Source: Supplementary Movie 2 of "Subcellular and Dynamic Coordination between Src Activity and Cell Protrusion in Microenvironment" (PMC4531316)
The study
The authors confine single human umbilical vein endothelial cells (HUVECs) in elliptical wells (20 x 80 µm) of a thin PDMS gel membrane on fibronectin-coated glass, peel the membrane off during imaging to remove the constraint, and follow Src activity and cell-edge movement.

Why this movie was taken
It shows one representative cell before and after release. The cell expresses a membrane-targeted FRET biosensor for Src (KRas-Src, ECFP and YPet). Four panels: top left, ECFP/FRET emission ratio (colour bar from 0.20, blue, low Src activity, to above 0.48, red, high), background masked black; top right, DIC; bottom left, CFP intensity; bottom right, FRET intensity. Discrete high-ratio spots near the cell centre may be biosensor trapped in perinuclear organelles, according to the authors. The printed clock runs from 0.0 to 51.0 min over 35 frames, about 1.5 min apart on average; the clock time of peeling is not stated. No scale bar.

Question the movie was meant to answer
After the constraint is removed, how does the cell edge move, and does Src activity change, where and when?

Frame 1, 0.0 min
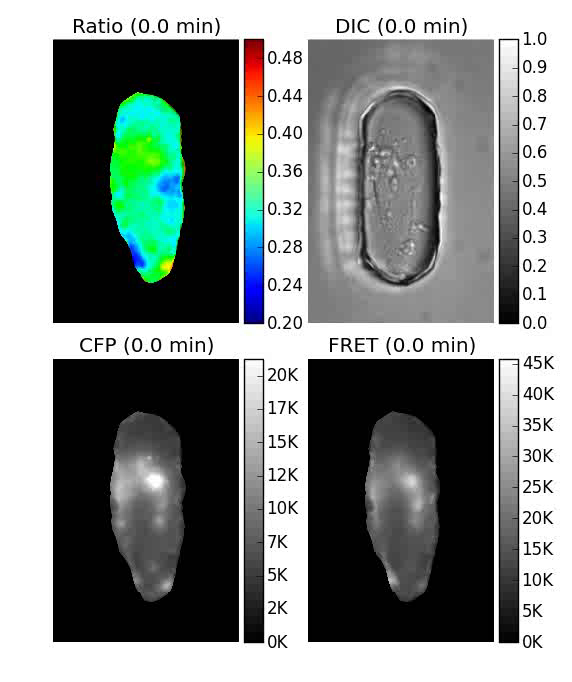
This single endothelial cell is held in an elongated shape by the walls of its PDMS well: it can adhere to the fibronectin beneath it but has nowhere to spread. The DIC view still shows the well's sharp rim around the cell, so the constraint is in place. Normally, integrins binding fibronectin recruit and activate Src at adhesions, where Src phosphorylates FAK, paxillin and p130Cas; this promotes adhesion turnover and Rac-driven actin protrusion. The KRas-Src sensor sits on the plasma membrane, and its phosphorylation lowers FRET, so the ECFP/FRET ratio rises with Src activity. Peeling the membrane will suddenly give the edge free fibronectin, testing whether Src changes as the edge moves.

For now, Src activity is moderate and fairly even, at roughly 0.31–0.36 over most of the cell, with no continuous active rim. One tapered end carries a small high-ratio spot and, on its opposite flank, a low-ratio patch; another low patch lies along mid-cell. With one time point, these could be local signalling differences or probably uneven sensor pools or slight channel mismatch. The brightest sensor, around mid-cell, is probably perinuclear membrane; its ratio is only slightly raised, so brightness there does not mean strong Src activity.

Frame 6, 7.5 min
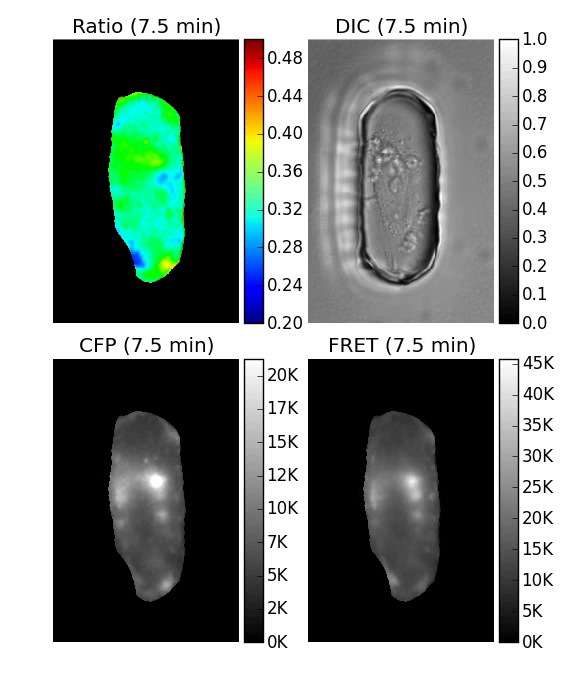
The cell stays confined, so this is still the pre-release baseline: DIC shows the well rim unchanged, and Src activity holds near 0.31–0.36 with no lasting active rim. Inside, the cell remains busy, with granules and vacuoles rearranging. One flank near the tapered end fills out in a single step between 3.0 and 4.5 min and then holds, while a strip in the notch on the other flank appears at 3.0 min alone. Both start dim and read high, so thin membrane or wall-scattered light crossing the mask cutoff is at least as likely as protrusion into leftover room within the well.

The mid-cell low-ratio patch fades steadily, from about 0.285 to 0.305, which could be a local rise in Src activity or redistribution of sensor. The low and high patches at the tapered end persist. The low one coincides with FRET-channel signal that CFP does not match, so it could be truly low Src activity or an uneven signal between channels.

A compact bright body appears by 3.0 min, shifts toward the flank at the opposite end and is gone by 7.5 min, perhaps a sensor-loaded vesicle or drifting debris. Its brief high ratio may reflect movement between channel exposures, so it is weak evidence for Src activation.

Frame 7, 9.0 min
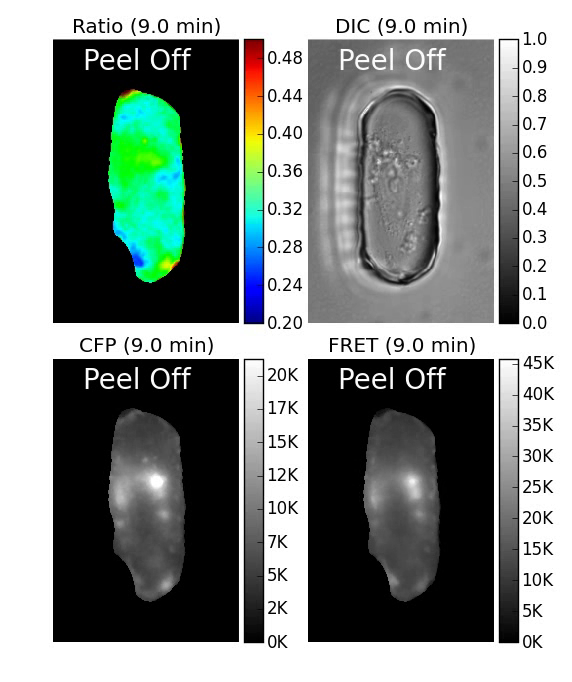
The movie marks peeling at 9.0 min, but the cell has not yet responded as a freed cell would: DIC still shows the well rim in place and the granules almost unmoved. This frame was probably taken just before the membrane came away, so it serves as the last confined reference.

The cell's edge shifts only slightly. The flank near the tapered end bulges into a small shoulder, and the blunt end gains a thin sliver at one corner, probably the same minor probing of leftover well space as before.

Src activity across the cell body stays near 0.31–0.36, and the low patch at the tapered end persists. Ratios above 0.44 appear at the blunt-end sliver and on the rim beside the existing high spot. These could be local Src activation in newly extended membrane, but sensor signal is dim at the blunt-end corner, especially in FRET, and edge motion between exposures can inflate the ratio. They cannot yet be called a response to release.

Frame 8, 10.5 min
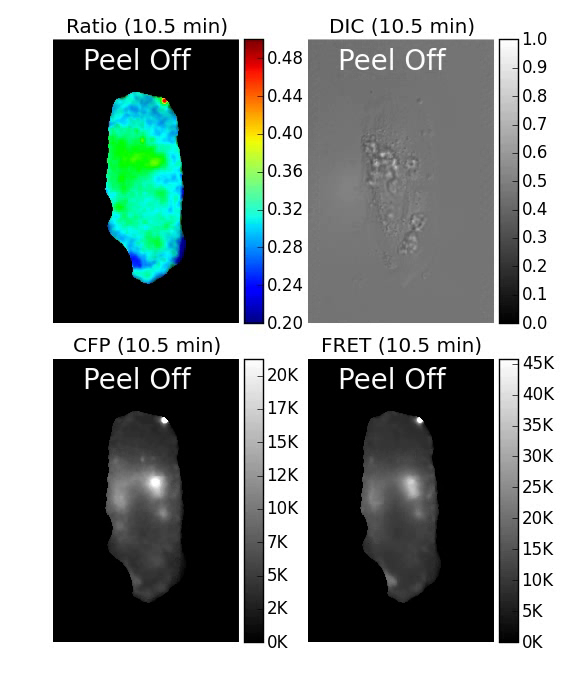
The cell is now free: the well rim has vanished from DIC, so the membrane came away between 9.0 and 10.5 min. The cell keeps its elongated outline and granule layout, so it was neither torn off nor made to recoil. Adhesions to fibronectin, with the existing actin cytoskeleton, probably hold the shape. Small bulges on both flanks near the tapered end could be the first spreading, but resemble the earlier shifts.

Src activity shows no burst on release. Mid-cell stays near 0.31–0.35 and the blunt end slips only slightly, from about 0.31 to 0.30, while a rim strip on the flank opposite the persistent low patch falls from about 0.33 to 0.27. Sensor fluorescence drops by about a fifth in both channels at the same moment, so the loss of wall-scattered light, or a shift in focus, explains these dips better than lower Src activity. The earlier high spot at the tapered end also disappears with the wall, weakening its reading as Src activation. A new compact spot at the blunt end, intense in both channels and visible as a small round body in DIC, is probably debris or a membrane fragment.

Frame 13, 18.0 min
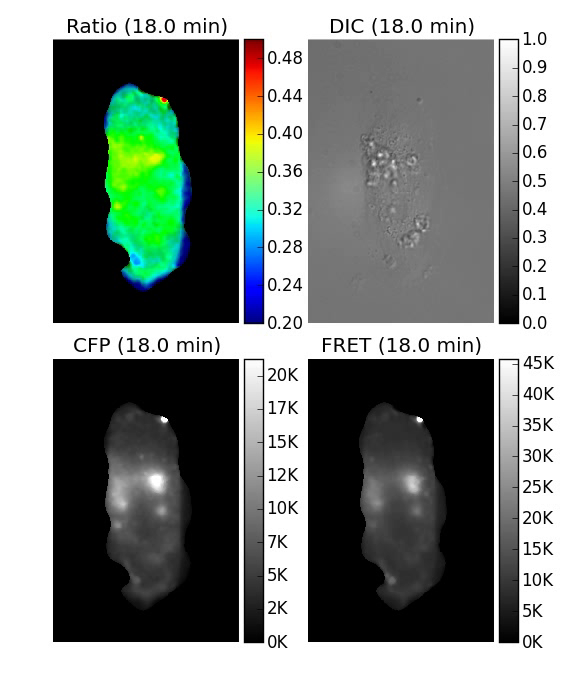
The freed cell has begun to spread, covering about 14% more area than under confinement, and the edge advances in separate lobes rather than all around. On the flank opposite the notch, the bulge near the tapered end seen at 10.5 min persists and grows, so it was probably early spreading. One corner of the blunt end and the tapered tip push out by about 13.5–15.0 min, and a lobe at mid-flank is clear by 16.5 min. The other flank moves little, and its notch deepens as the tip extends past it. Patchy actin polymerization and new adhesion to fibronectin probably drive these lobes.

The Src ratio makes one small step up: mid-cell goes from its confined 0.32 to about 0.34 and the perinuclear band from 0.35 to about 0.38, both by 13.5 min and then level, while the two ends change little. This could be a modest rise in Src activity, but DIC also sharpens between 12.0 and 13.5 min, so refocusing and the missing wall may contribute. The new lobes read lower, about 0.24–0.30. Their signal is dim, and the ratio falls with brightness inside the body too; weak signal at thin edges can create such false gradients (PMC8418531), so low Src activity there is uncertain. The bright blunt-end spot stays put as membrane advances beside it, consistent with debris or an attached fragment.

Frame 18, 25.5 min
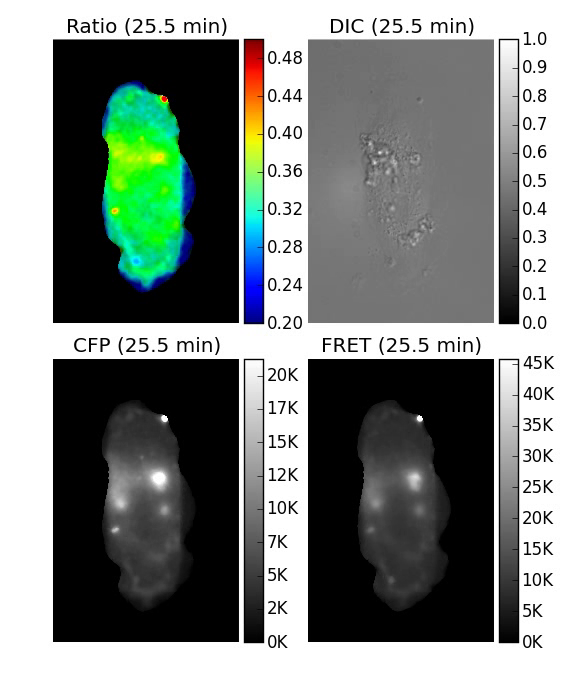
The cell keeps spreading slowly, to about 23% beyond its confined area, and it now also advances on the flank that had lagged: the notch near the tapered end gradually fills, while the lobe opposite pushes outward and the blunt end's shoulder and crown creep forward. The tapered tip gains little. The mid-flank lobe drops out of all the sensor panels at 22.5 min and is back 1.5 min later, so its dim signal probably fell below the mask cutoff, though brief retraction is possible.

Src activity shows no new change. The body holds near 0.33–0.37 and the perinuclear band stays level at about 0.38. The lobes opposite read about 0.24–0.25 and the thin rim at the crown and shoulder about 0.29; they meet the body at a sharp border where sensor brightness also drops. The filled notch, where the sensor is brighter, reads about 0.31. New membrane therefore need not read very low, and local thickness or sensor signal probably sets much of this pattern.

A spot inside the lagging flank brightens, more in CFP than in FRET, and reaches about 0.42. It is probably sensor concentrated in a vesicle rather than Src activation at the edge.

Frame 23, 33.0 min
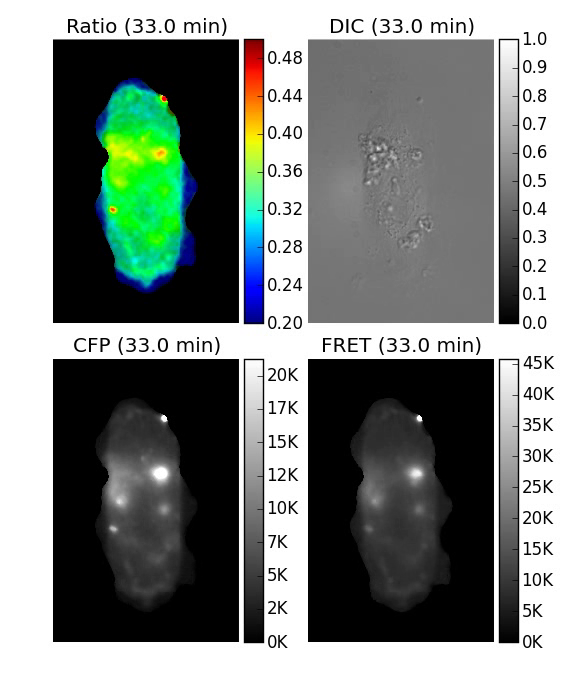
The cell keeps spreading by local protrusion, now more on the flank that lagged. The notch near the tapered end fills almost completely, the blunt-end shoulder swells from about 28.5 min, and a thin rim then emerges at mid-flank. Opposite, the mid-flank lobe sharpens to a point and the lobe nearer the tapered end broadens, while the tip barely moves. Between shoulder and mid-flank, the edge beside the perinuclear band stays put and becomes a concave waist, probably held by persistent adhesions and contractile actin.

Src activity remains split: about 0.33–0.36 in the body and 0.36–0.39 in most of the perinuclear band. The lobes opposite and the tip read about 0.24–0.25; the shoulder, crown and new mid-flank rim read about 0.26–0.29. The filled notch, with brighter sensor, stays near 0.31–0.32, so the ratio again follows sensor brightness. The compact bright spot at the band's far end climbs alone, from about 0.395 to 0.41, and may be sensor trapped in an organelle. The least mobile edge adjoins the highest ratio, but concentrated perinuclear sensor confounds that link. The small low-ratio spot at the tapered end fades as its FRET-only signal disappears, so sensor or channel change explains it better than Src activation. The lagging-flank vesicle fluctuates, ending near 0.43–0.44.

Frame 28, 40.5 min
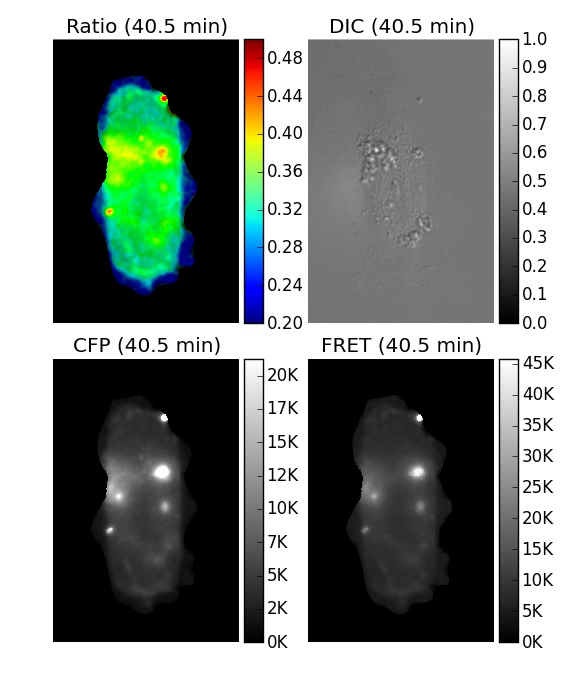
The cell continues to spread by switching which parts of its edge protrude, and now covers about 39% more area than when confined. The most active site is the flank opposite the waist, just below the blunt end: nearly smooth at first, it begins to bulge by about 37.5 min and forms a distinct lobe by 40.5 min. The crown also advances, and the waist-side mid-flank rim widens into a pointed lobe. The older lobes opposite mostly hold their reach, the one nearest the tapered end becoming more indented, and the tip barely moves. Locally switching actin assembly and adhesion probably explain this patchiness.

Src activity does not change during this interval. The body remains near 0.32–0.37 and the perinuclear band near 0.38, with its bright spot above 0.40. The lobes read about 0.24–0.27, still in line with their dim, thin membrane, so lower Src activity there is not established. The newest lobe emerges beside the band's other end, weakening the earlier link between high ratio and an immobile edge.

The waist-side vesicle shifts slightly outward; its ratio dips, then recovers, without spreading into the adjoining lobe.

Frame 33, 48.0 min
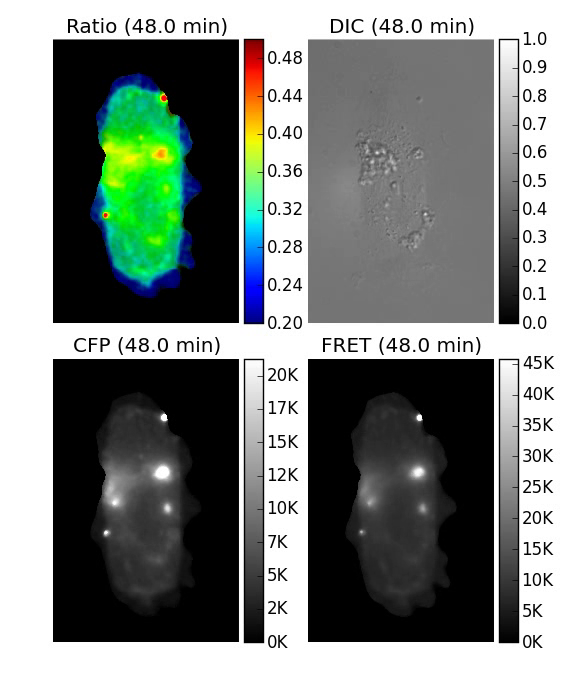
The cell keeps spreading patchily, and its tapered end, largely stalled since its early advance, moves again: membrane beside the tip swells outward, gradually at first and clearly from about 43.5–45 min, broadening that end. On the flank opposite the waist, the mid-flank and tapered-side lobes lengthen and sharpen, while the lobe that was newest at 40.5 min only holds its ground. The waist itself barely moves, but the pointed lobe next to it spreads along the edge toward it. That lobe vanishes from the ratio and both sensor channels at 43.5 min and is back at 45 min at full reach, so masking of dim membrane fits better than retraction.

Src activity still shows no cell-wide change: the body reads 0.32–0.37, the perinuclear band about 0.37–0.40 and the dim lobes about 0.24–0.28. The waist-side vesicle moves outward and exceeds 0.44 as it brightens in both CFP and FRET. Its own signal above the surrounding membrane keeps roughly the same CFP-to-FRET balance as before, so the peak probably reflects sensor accumulating in a spot that is less diluted by other membrane near the thin edge. A new burst of Src activity is less likely, and the adjoining lobe stays low.

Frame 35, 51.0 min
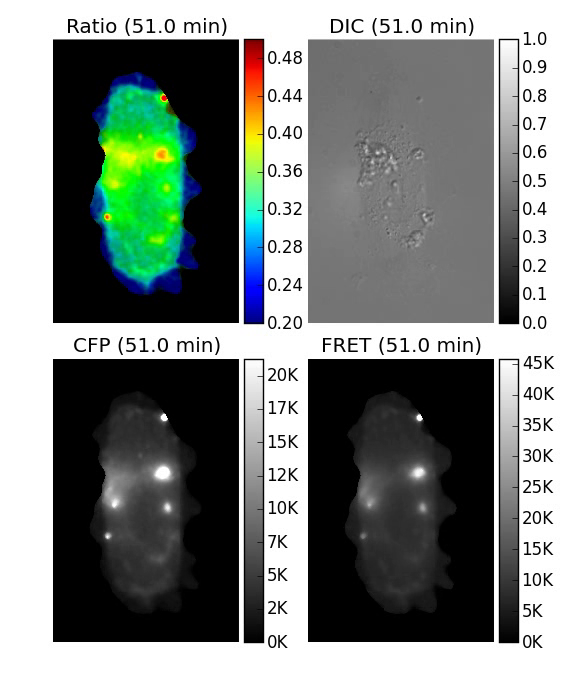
The cell is still spreading by separate lobes rather than as one continuous front, and now covers nearly half as much area again as under confinement. The blunt-end shoulder above the waist sharpens into a point, and opposite it the lobe that had stalled at 48.0 min pushes outward again. The swelling beside the tapered tip also makes one of the largest gains, extending into a blunt lobe. The mid-flank lobe opposite barely moves, and the tapered tip draws back slightly or dims below the mask. This start-and-stop behaviour fits local actin assembly competing with contraction and adhesion turnover, though none of these is imaged directly.

Src activity remains split: the body stays near 0.32–0.37, the perinuclear band at 0.36–0.40 and the dim lobes at about 0.24–0.28. The waist-side vesicle shifts back inward and its ratio falls a little, so its peak did not herald activation at the edge.

Overall, about 40 min of release brings gradual, patchy protrusion. The Src ratio shows no burst, only the small early step in the body that then holds level. Advancing lobes read low, but thin, dim membrane leaves their true Src activity uncertain.

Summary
A fibronectin-bound endothelial cell can spread where its edge finds free matrix. Integrin adhesions, actin assembly and contraction normally set where it protrudes; Src tunes adhesion turnover. From 0.0 to 9.0 min the PDMS well confines this cell, whose edge shifts only slightly while the Src ratio stays near 0.31–0.36. The wall disappears between 9.0 and 10.5 min, but the cell keeps its elongated shape, so release causes no visible recoil. By 18.0 min separate lobes are advancing and area is up about 14%. From 25.5 to 33.0 min the lagging flank joins in and its notch fills; new lobes form near the blunt end around 40.5 min and beside the tapered tip around 45–51 min. At 51.0 min lobes surround much of the former footprint, area is up about 48%, and a concave waist remains. Mid-cell ratio steps from about 0.32 to 0.34 and the perinuclear band from 0.35 to 0.38 by 13.5 min, then both hold; dim lobes read roughly 0.24–0.29.

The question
The movie partly answers it. Edge movement is clear: after release, the edge advances slowly and unevenly, in lobes that start, pause and resume at different times (compare 9.0, 25.5, 40.5 and 51.0 min). Src activity is less certain. No burst follows release at this sampling rate. The ratio dips slightly at 10.5 min, then rises by about 6–7% in mid-cell and the perinuclear band by 13.5 min and stays level while spreading continues. The other filmed cell also reads higher once its wall is gone. This may be a modest, lasting Src increase, but wall removal and a focus change coincide with it. Advancing lobes read low throughout, yet the ratio falls with sensor brightness inside the body as well, and thin, weak edges are known to give false gradients (PMC8418531). Lower Src activity at the protruding edge is therefore not shown. One cell cannot show whether Src drives or follows movement.

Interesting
First, a steep ratio border persists between the cell body and new lobes, roughly along the former footprint. Free membrane sensor should blur it: this sensor diffuses at about 0.18 µm²/s in HeLa cells (PMC2517613), several micrometres within a minute. Brightness drops at the same border, and the brighter filled notch lacks it, so thickness and background error probably explain much of it. Lobes on the flank opposite the waist read somewhat lower than brightness alone predicts, so a local kinase–phosphatase balance, or uneven background, remains possible. Test with a non-phosphorylatable sensor, Src inhibition and TIRF.

Second, the waist beside the clustered granules and perinuclear band barely advances while lobes form around it. Contractile bundles or stable adhesions may hold it. The immobility is clear, the mechanism a guess. Image paxillin and myosin II, and test whether blebbistatin releases the waist.

Third, a compact spot in the waist-side flank gains both CFP and FRET signal, and its ratio exceeds 0.44 at 46.5–48.0 min without any rise in the adjoining lobe. Its own CFP-to-FRET balance hardly changes, so sensor accumulating in a vesicle near the thin edge fits better than a burst of Src activity. Its high CFP share could still reflect an acidic compartment, since many yellow fluorescent proteins are quenched by acid (PMC6032295). Test with LysoTracker, bafilomycin and Src inhibition.

